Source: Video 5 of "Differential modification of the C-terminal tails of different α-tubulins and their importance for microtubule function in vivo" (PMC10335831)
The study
The authors examine TTLL5, an enzyme of the family that adds glutamate side chains to tubulin, in Drosophila ovaries and wing nerves. They change its level or activity and look at microtubule-based processes, including ooplasmic streaming, the bulk movement of oocyte cytoplasm.

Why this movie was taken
It is the overexpression case in a set of five movies (control, two mutants, rescued mutant, overexpression). Living stage 10B oocytes were dissected into halocarbon oil and filmed in transmitted light (called bright-field in the methods, DIC in the text) with a 60x objective on a spinning-disk microscope. Females carried MattubGal4/UAS-Venus::TTLL5, which adds extra TTLL5 in the germline. No fluorescence is shown; grey contrast shows vesicles and other particles. Two oocytes are shown, apparently one after the other. The methods state one image every 2 s for 2 min, but the printed clock reaches 03:00 (apparently min:s). No scale bar is visible in the frames supplied.

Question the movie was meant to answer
How does the cytoplasm move, if at all, in different parts of oocytes with extra TTLL5, and do the two oocytes look alike?

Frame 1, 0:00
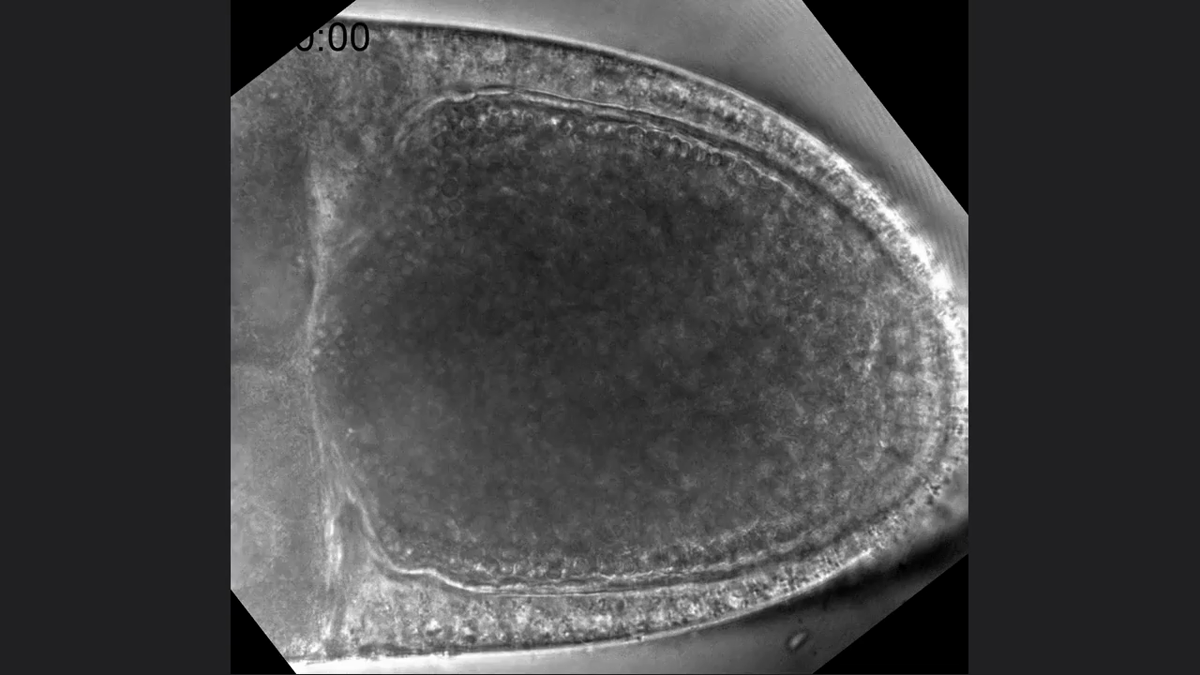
This is a stage 10B egg chamber, in which one large oocyte is growing under a sheath of follicle cells, with its sister nurse cells pressed against its anterior face. The follicle cells form a thick columnar layer along the sides and around the posterior pole. At the anterior corners this layer bends inward between nurse cells and oocyte, which fits the centripetal migration expected at this stage. The ooplasm is packed with granules, probably mostly yolk and lipid droplets, and larger round vesicles line the lateral cortex. These particles will act as natural tracers of flow.

In wild-type oocytes, fast streaming begins around this stage. Other work shows that kinesin-1 drives it by carrying cargo along microtubules, which drags the surrounding fluid, and by sliding microtubules against one another. Streaming mixes the ooplasm with material arriving from the nurse cells and helps deliver determinants to the posterior. TTLL5 adds glutamates to tubulin tails, where motors engage the microtubule, so extra enzyme in the germline could alter kinesin-driven force or microtubule organisation.

At this moment the oocyte looks intact, with a continuous cortex and dispersed granules reaching the posterior. A single frame cannot show whether the ooplasm is moving; that depends on how the granules shift next.

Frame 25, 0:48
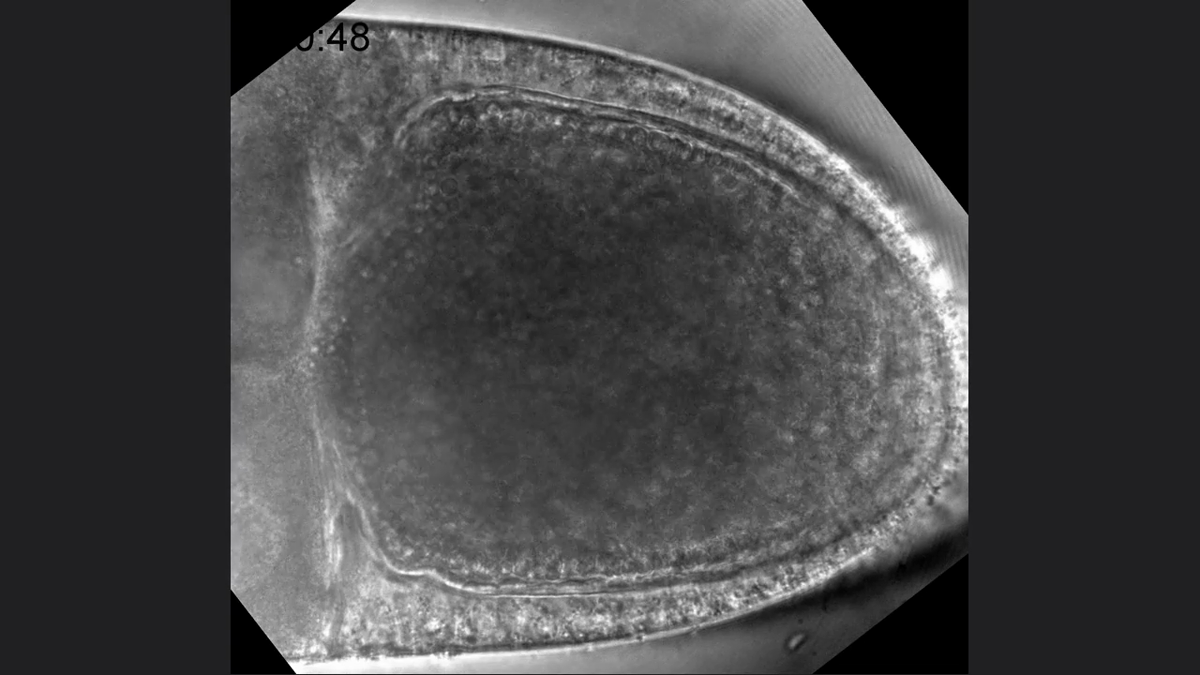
The ooplasm is streaming as one ordered circulation that spans the oocyte. Between 0:00 and 0:48 granules move toward the posterior along the side with the more conspicuous vesicle row, cross in front of the posterior pole, return along the opposite side and cross behind the nurse cell border. The nurse cell border, oocyte outline and follicular layer hold position, so this is neither drift of the egg chamber nor a change of focus.

Flow is fastest just inside the lateral cortex, at up to about 12% of the oocyte's length per minute, and nearly stops at the hub, where the darker centre keeps much of its texture. If the oocyte is about 150 µm long, as is typical for stage 10B (PMC13622435), the peak is near 0.3 µm/s, within the 0.1-0.4 µm/s reported for streaming (PMC7616086). The vesicle row itself scarcely moves, so a still cortical layer borders the fastest stream.

Extra TTLL5 has therefore neither frozen nor scrambled this oocyte's cytoplasm. Kinesin-1 is the likely driver, since diffusion would not carry granules along one common loop. A fast rim and slow core would fit force generated near the cortex, where other work places the streaming microtubules, though none are visible here.

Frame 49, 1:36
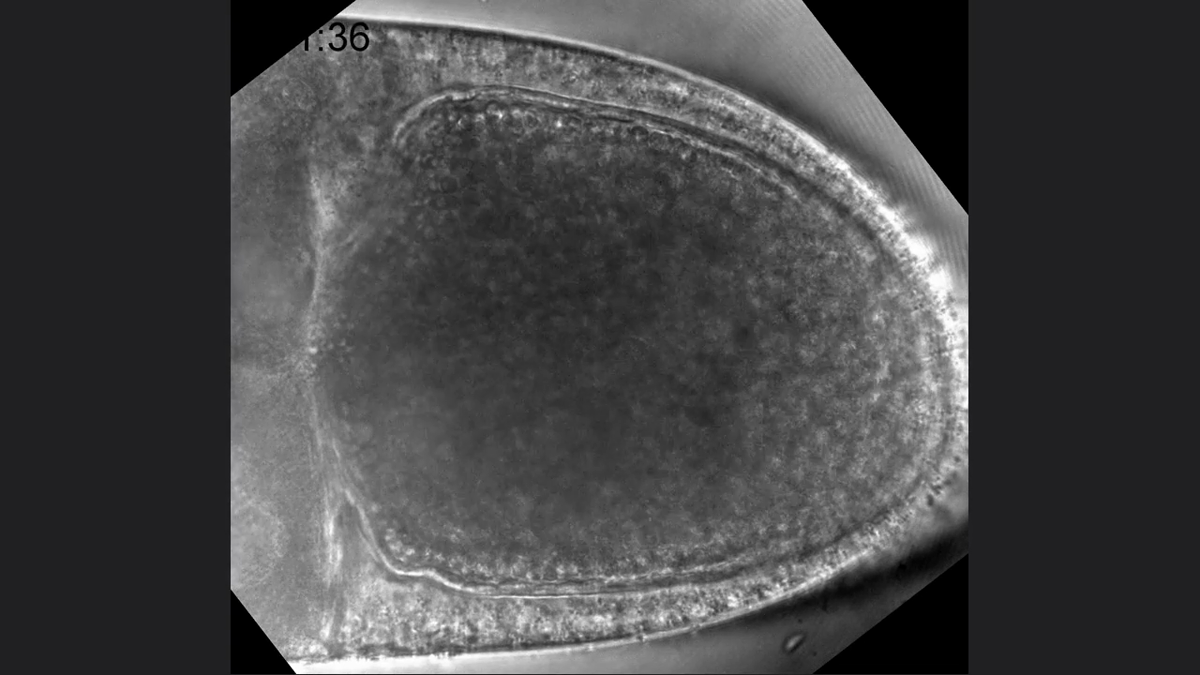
The same circulation continues through 1:36 with unchanged direction and no pause, so the motors are pulling steadily and in a coordinated way. Granules still run posteriorly along one lateral side and return along the other, at about 5-10% of the oocyte's length per minute over most of the loop. The texture in these streams is replaced within about 10 s, whereas the texture at the hub largely survives that long.

A small dark patch near the boundary with the granular posterior, clear by about 1:18, drifts about 1% of the oocyte's length toward the posterior and the return side by 1:36. That is the local direction of flow at nearly the local speed, so the patch is probably a piece of ooplasm carried by the stream, slow because it lies in the inner part of the loop.

The lateral vesicle row again keeps its position beside fast-moving ooplasm, which supports a nearly still cortical layer. In wild-type oocytes, cortically anchored microtubules give kinesin-1 something to push against, and that arrangement probably operates here too.

The persistent dark centre may reflect both slow flow at the hub and thicker, light-scattering ooplasm, so it says little about mixing.

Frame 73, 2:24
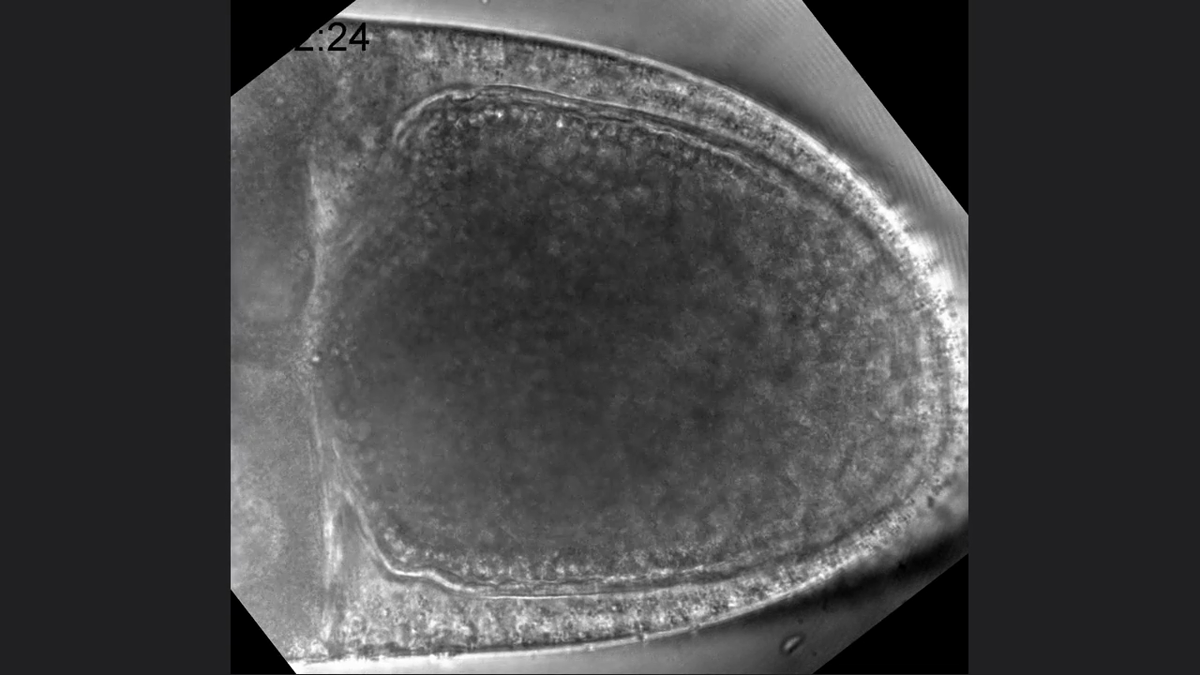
Streaming holds its single-loop pattern to 2:24 without slowing or reversing: granules still pass posteriorly along one side, around the posterior and back along the other, at the same speed as before. An oocyte with extra TTLL5 has thus kept ordered flow for nearly two and a half minutes. Such persistence fits continuous work by many motors aligned with one another, probably kinesin-1 on microtubules, rather than a brief contraction of the egg chamber, which would also have displaced its outline. The nurse cell border, follicular layer and lateral vesicle row stay in place.

The dark patch at the edge of the granular posterior keeps drifting with the stream, loses its sharp form after about 1:56 and is only a diffuse zone by 2:24. Shear between faster outer and slower inner ooplasm would spread such a patch, though it may also have left the focal plane.

The broad contrast between the dark centre and granular posterior remains. The centre is the hub of the loop, so its contents are exchanged slowly with the surrounding stream even while that stream circulates.

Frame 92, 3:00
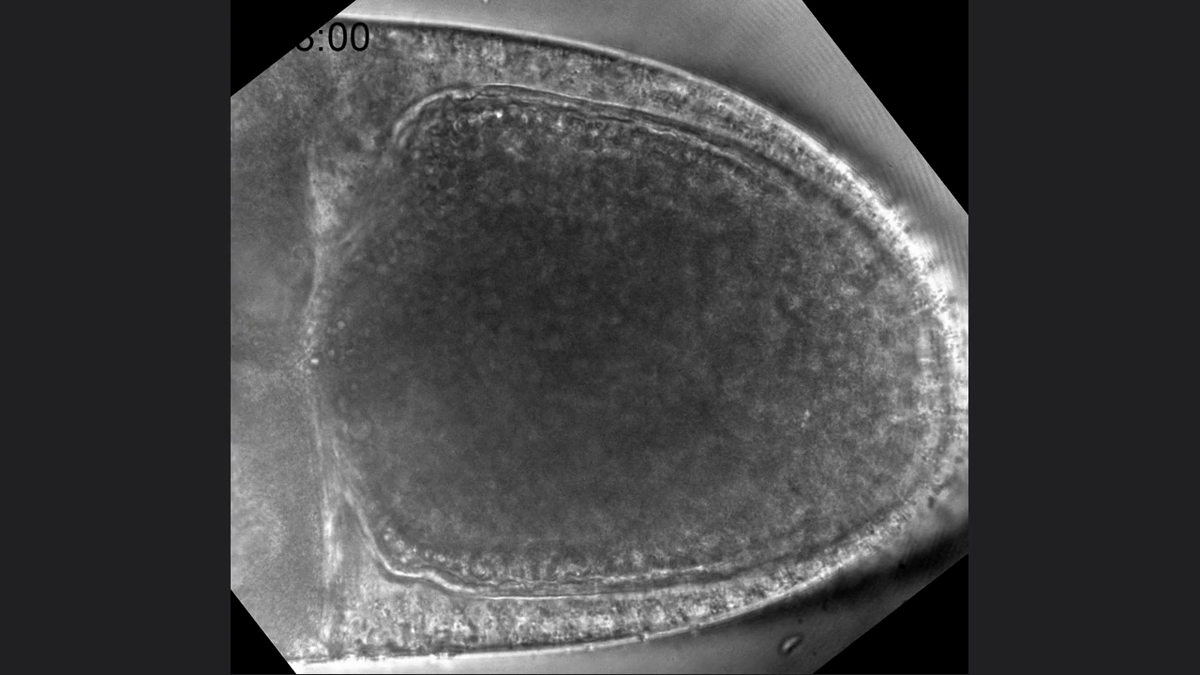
The single circulation persists to the 3:00 mark with the same direction and about the same speed, so extra TTLL5 has left this oocyte's streaming continuous for the whole recording. Individual particles now show it directly. A bright pair in the posterior ooplasm can be followed from about 2:24 to 2:40, and another bright particle from about 2:48 to 3:00. Both glide across the posterior toward the return side at about 6-7% of the oocyte's length per minute, the speed of the ooplasm around them. Each is visible for only part of the interval, so the flow probably also carries particles into and out of the focal plane.

The lateral vesicle row keeps its place, though its individual vesicles change appearance over time, so the cortical layer is nearly still rather than rigidly fixed.

The nurse cell border has shifted by less than 1% of the oocyte's length and the oocyte has not visibly swollen. The motion therefore looks generated within the oocyte, probably by kinesin-1, rather than by rapid nurse cell dumping, the myosin-II-driven transfer that in wild type comes at late stage 10B to 11 (PMC8896832).

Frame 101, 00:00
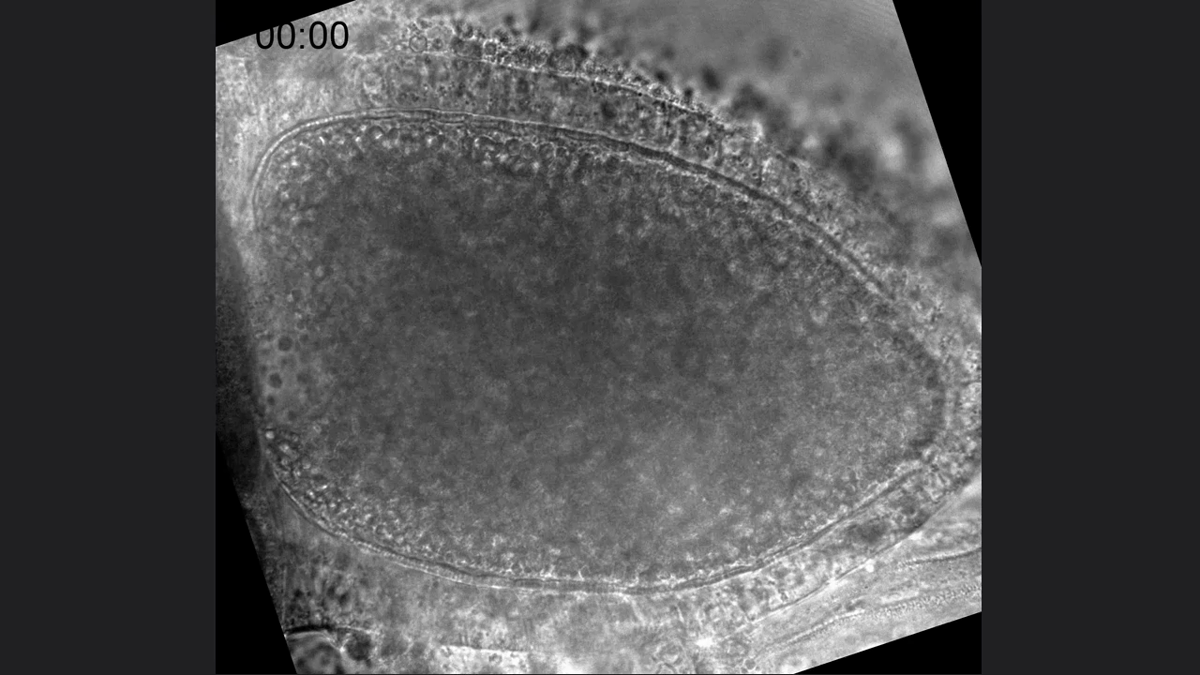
The clock has restarted on the second oocyte, so the differences from 3:00 are between two egg chambers and not something the first oocyte did. This oocyte also has extra germline TTLL5 and looks intact. A columnar follicle layer surrounds it, and a sharp double line separates the two, probably the oocyte surface and the vitelline material that follicle cells secrete at these stages.

Its ooplasm has a similar layout, with vesicles crowded beneath the lateral cortex and finer granules filling the interior. The dark centre is fainter, which could reflect depth or thickness more than mixing. Several larger round bodies, perhaps lipid droplets or yolk, sit near the anterior face and may prove easier to follow than the fine granules.

Nurse cells are barely in view, so dumping will be harder to exclude here. One frame cannot show streaming; the test is whether interior granules rearrange while the cortex and follicle layer hold still.

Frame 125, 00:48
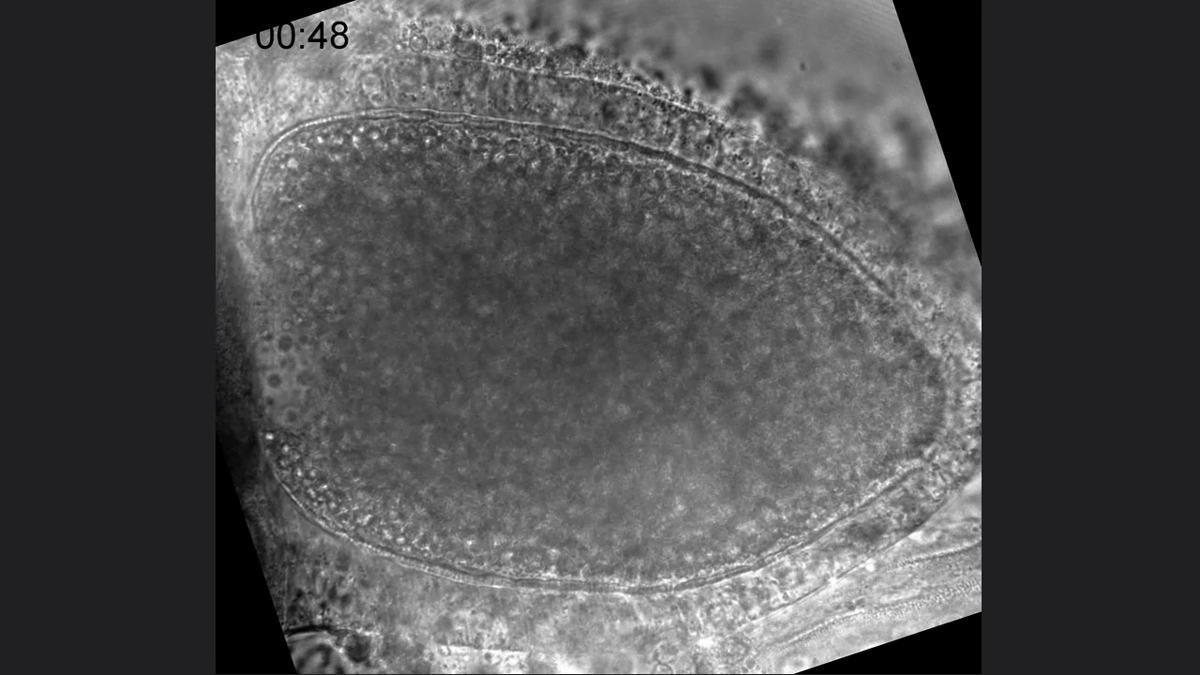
The second oocyte is streaming too, but more slowly and in a different pattern from the first. From 00:00 to 00:48 its anterior half holds one vortex: granules move posteriorly along one lateral side, turn across the oocyte near its middle and return to the anterior along the other. Its posterior half holds a weaker circulation turning the opposite way. Speeds in the anterior vortex are about 2-3% of the oocyte's length per minute, roughly a quarter to a third of those in the first oocyte, and about half as much again in the posterior. The fine texture is still partly recognisable after 10 s, which argues against fast flow hidden perpendicular to the focal plane. Both oocytes with extra TTLL5 therefore move their ooplasm, probably by kinesin-1 on microtubules, but they do not move it alike.

In wild type, small vortices precede the cell-spanning one as streaming matures (PMC7616086), so this oocyte may simply be slightly younger, or its motors may deliver less coordinated force.

The large round bodies at the anterior face and the vesicles under the lateral cortex do not join the flow. The still outline gives no sign of strong inflow from the nurse cells.

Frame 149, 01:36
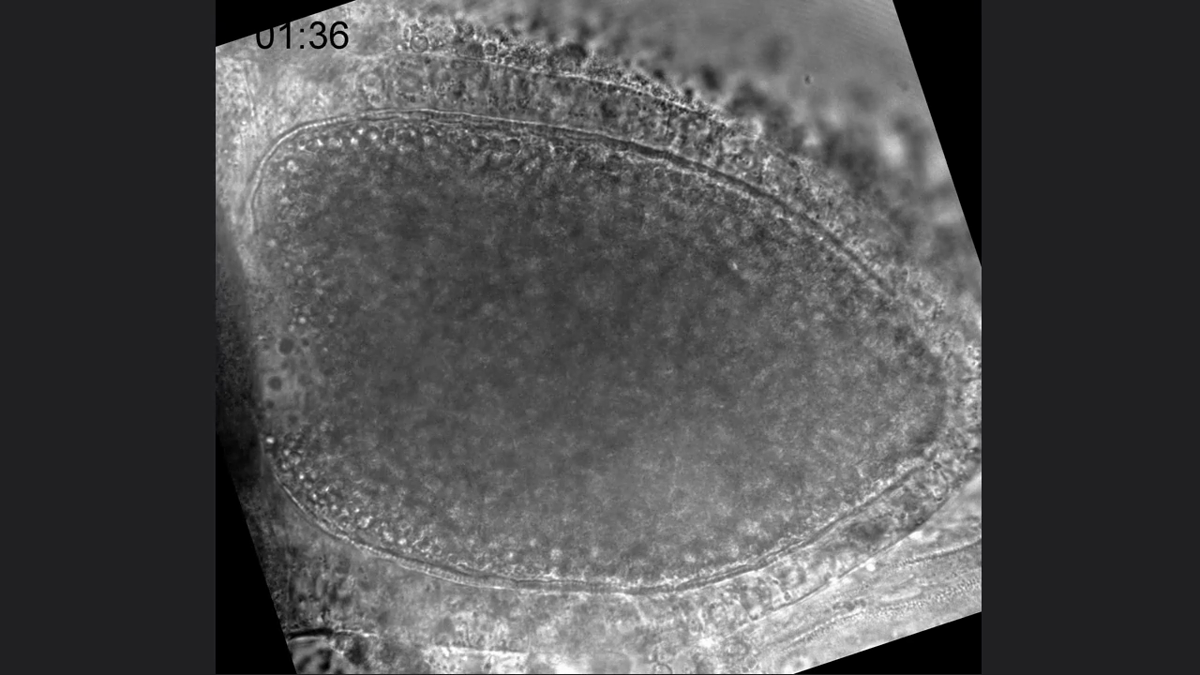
The second oocyte keeps its two-part flow through 01:36. The anterior vortex continues in the same sense, at about 2-3% of the oocyte's length per minute and fastest where it sweeps across the front of the oocyte, while the posterior counter-circulation stays at about half that speed. Force generation is therefore sustained and organised, but the loop does not extend to the posterior pole as it did in the first oocyte. This ooplasm will be mixed within each half more readily than between them.

The two largest round bodies at the anterior face keep their spacing and shift together by less than 1% of the oocyte's length, as does the neighbouring cortical vesicle band, so they probably ride a small displacement of the anterior cortex rather than the flow. The moving arm of the vortex passes just posterior to them. They are probably held in a meshwork or in stagnant fluid, although the clear zone around them could instead belong to the nurse cell or follicle cell boundary, outside the ooplasm.

The vesicles beneath the lateral cortex also persist as a row, with many recognisable over several views, consistent with a cortex that is anchored while the interior slides past it.

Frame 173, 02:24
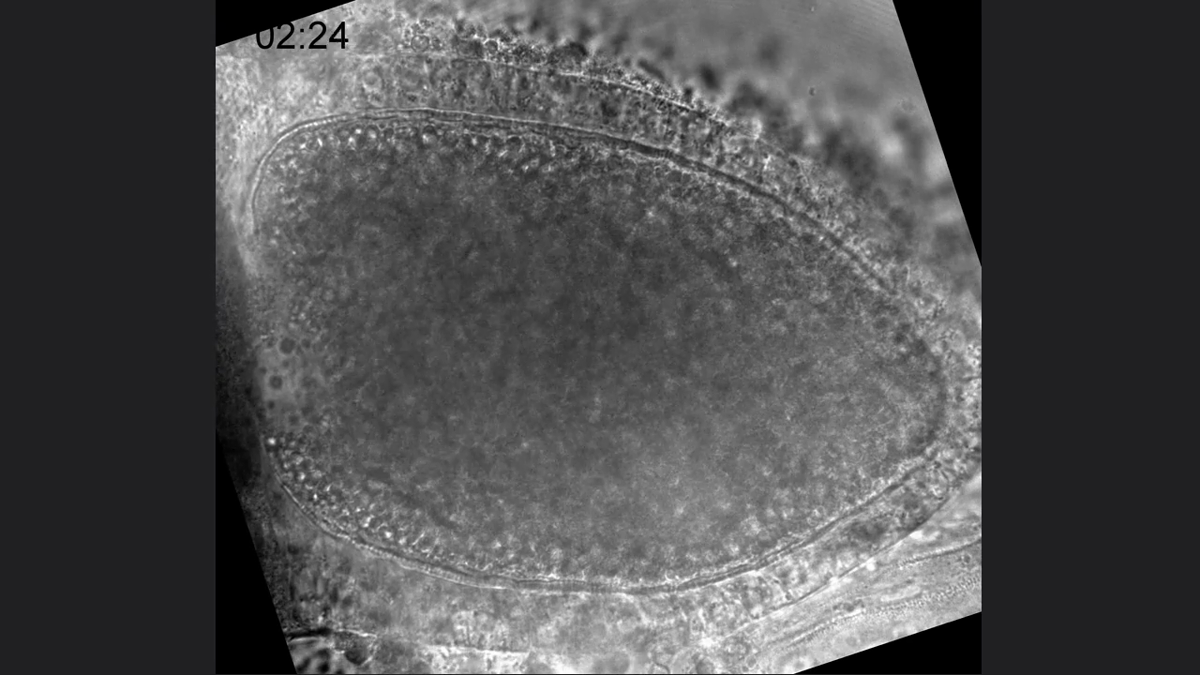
The second oocyte keeps streaming through 02:24 with no pause: the slow anterior vortex and the weaker, opposite posterior circulation hold their positions and directions, so its motors are still doing steady work in a stable arrangement. The oocyte surface and follicle layer hold still.

The two large round bodies at the anterior face again barely move, so they are either held firmly or lie outside the flow. Along the anterior-lateral cortex, vesicles remain crowded in their band, bordered on its inner side by a narrow dark streak that is clearer by 02:24. The streak stays put, and it marks a sharp change in motion: granules on its cortical side are almost still, while those just inside it run toward the anterior at about 3% of the oocyte's length per minute. It therefore lies at the shear boundary between anchored cortex and moving interior, though whether it is a structure or just a narrow zone poor in granules cannot be told.

The two oocytes thus share a mobile interior and a nearly still cortex, but differ in flow: one fast cell-wide loop in the first, slow paired circulations in the second.

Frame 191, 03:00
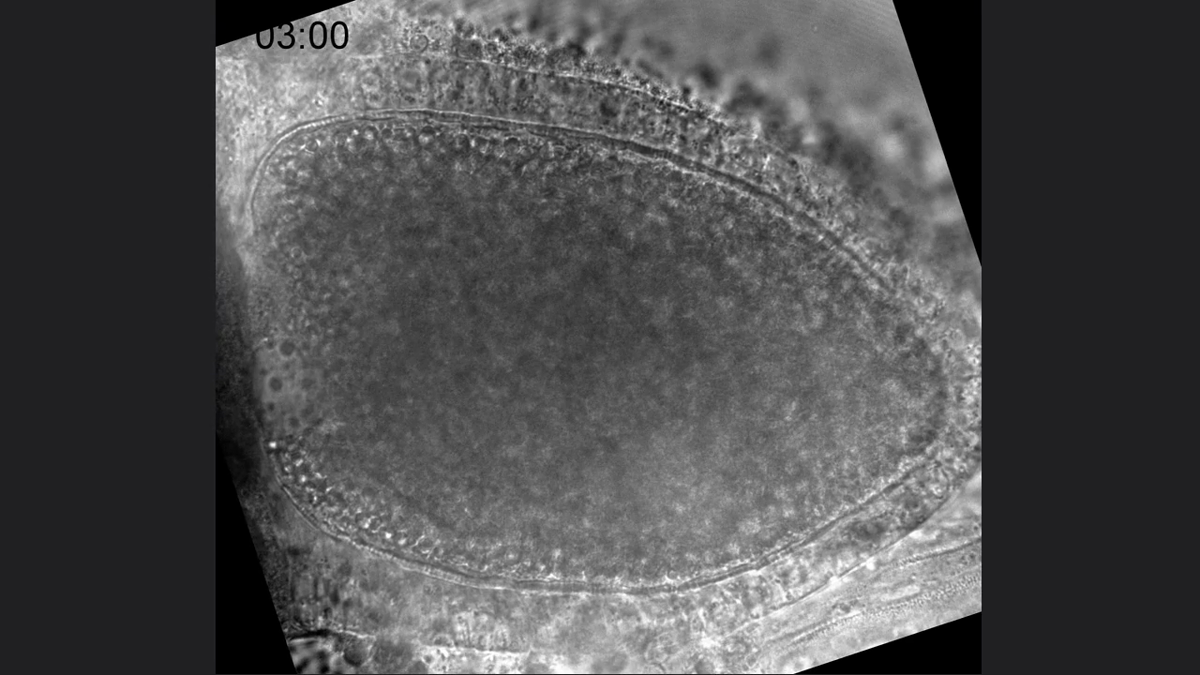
The second oocyte is still streaming at 3:00 in the same two-part pattern, so both oocytes with extra TTLL5 kept their ooplasm moving throughout. A bright speck in the central ooplasm can be followed from about 02:24 to 02:38: it drifts toward the anterior by about 1-2% of the oocyte's length along the return arm of the anterior vortex, then fades, probably carried out of focus. Its slow, steady drift matches the flow around it and gives no sign of stalling.

The dark streak inside the anterior-lateral vesicle band keeps its position to 3:00 while granules slide past its inner side, so the boundary between slow cortical and mobile inner ooplasm is lasting. The large anterior bodies also remain nearly in place.

The movie thus shows persistent, ordered motion in both oocytes, plausibly kinesin-1-driven, but at peak about three to four times slower in the second and split between two circulations. With two oocytes of one genotype, that difference could come from stage or focal depth as easily as from the amount of TTLL5 or tubulin glutamylation, neither of which is visible.

